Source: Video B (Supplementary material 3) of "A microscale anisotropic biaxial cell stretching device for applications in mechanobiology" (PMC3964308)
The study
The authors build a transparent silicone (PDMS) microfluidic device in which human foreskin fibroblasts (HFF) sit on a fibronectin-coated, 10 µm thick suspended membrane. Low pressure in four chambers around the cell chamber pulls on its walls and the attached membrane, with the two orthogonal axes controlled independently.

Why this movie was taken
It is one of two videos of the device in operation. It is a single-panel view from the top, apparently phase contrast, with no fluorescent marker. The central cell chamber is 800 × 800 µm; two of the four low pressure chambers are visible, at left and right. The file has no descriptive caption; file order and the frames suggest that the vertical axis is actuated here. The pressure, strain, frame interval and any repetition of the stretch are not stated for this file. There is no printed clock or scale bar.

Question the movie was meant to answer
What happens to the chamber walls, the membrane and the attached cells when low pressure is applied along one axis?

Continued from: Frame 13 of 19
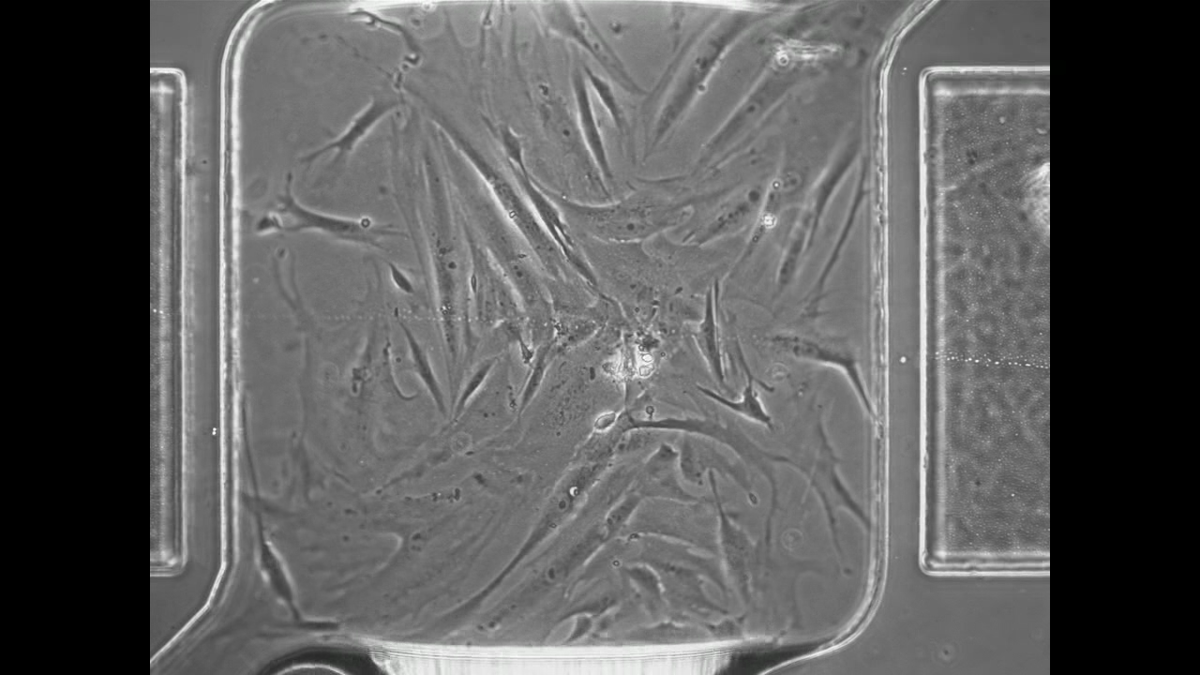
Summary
Human foreskin fibroblasts grip the fibronectin-coated membrane through integrin adhesions, which known biology links to contractile actin. Stretching the membrane should therefore stretch the cells passively. At frame 1 they are well-spread spindles and branched cells in an apparently resting chamber. By frame 3 the lower wall bows outward and cells move apart along the vertical axis, in proportion to their distance from a nearly still centre. Strain is roughly 5% at frame 4, 10% at frame 6 and 12% at frame 8, with gradually smaller steps to a peak of about 15–16% at frame 10. Cell landmarks across the chamber close by about 5% by then, while the side walls draw in far less. From frame 11 the sequence runs back: about 12% remains at frame 13, 5% at frame 16 and none measurable at frame 19, where the cells are back at their frame 1 positions. Cells that remain in view keep their tips, branches and overlaps; a few at the lower edge are hidden at high strain by refraction and reappear. Frames 2, 7, 12 and 17 repeat the frame before, and the frame interval is unknown, so rates cannot be given in real time.

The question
Low pressure along the vertical axis bows the chamber wall outward, lengthens the attached membrane and deforms the fibroblasts with it. Frames 1, 4, 8 and 10 show this clearly: granules above and below the clump separate by about 15–16%, with about a third as much narrowing across. The stretch is thus mainly along one axis but not purely so. For walls, membrane and gross cell shape during loading, the movie answers clearly. For attachment it answers partly: no cell visibly detaches, but adhesions, cytoskeletal tension and signalling are invisible. For release it is uncertain, because each later frame so closely matches a loading frame that the second half may be the first shown in reverse. Membrane strain is inferred largely from the cells themselves, and pressure is not given.

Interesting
Every release frame coincides with a loading frame at the same strain, with typical offsets around 0.1 µm, and a loose rod near the left-hand cells retraces even its irregular tilts. Perfect elastic recoil could explain the cells, but loose material should hardly repeat itself so exactly. Playback of loading images in reverse seems more likely to me, though compression hides the noise that could prove it. The companion movie, stretched along the other axis, has the same mirrored order. Original time-stamped images would settle this; beads bonded to the membrane plus fluorescent paxillin would then separate membrane motion from adhesion slip.

Because the sheet narrows about a third as much as it lengthens, cells about 30° from the horizontal should feel almost no change in length, while steep spindles feel most. Under many hours of cyclic stretch, umbilical cord fibroblasts reorient toward such a zero-strain direction (PMC3241701). The geometry is reasonably sure; any difference in response here is a guess. Calcium and zyxin imaging, sorted by cell angle, would test it.

Many spindles already point toward the central clump at frame 1. They may follow neighbouring cells, matrix or traction around it, or simply reflect seeding. My confidence is low. Time-lapse from plating, fibronectin staining and comparison of many chambers would tell; a viability dye would show whether the clump contains dying cells.

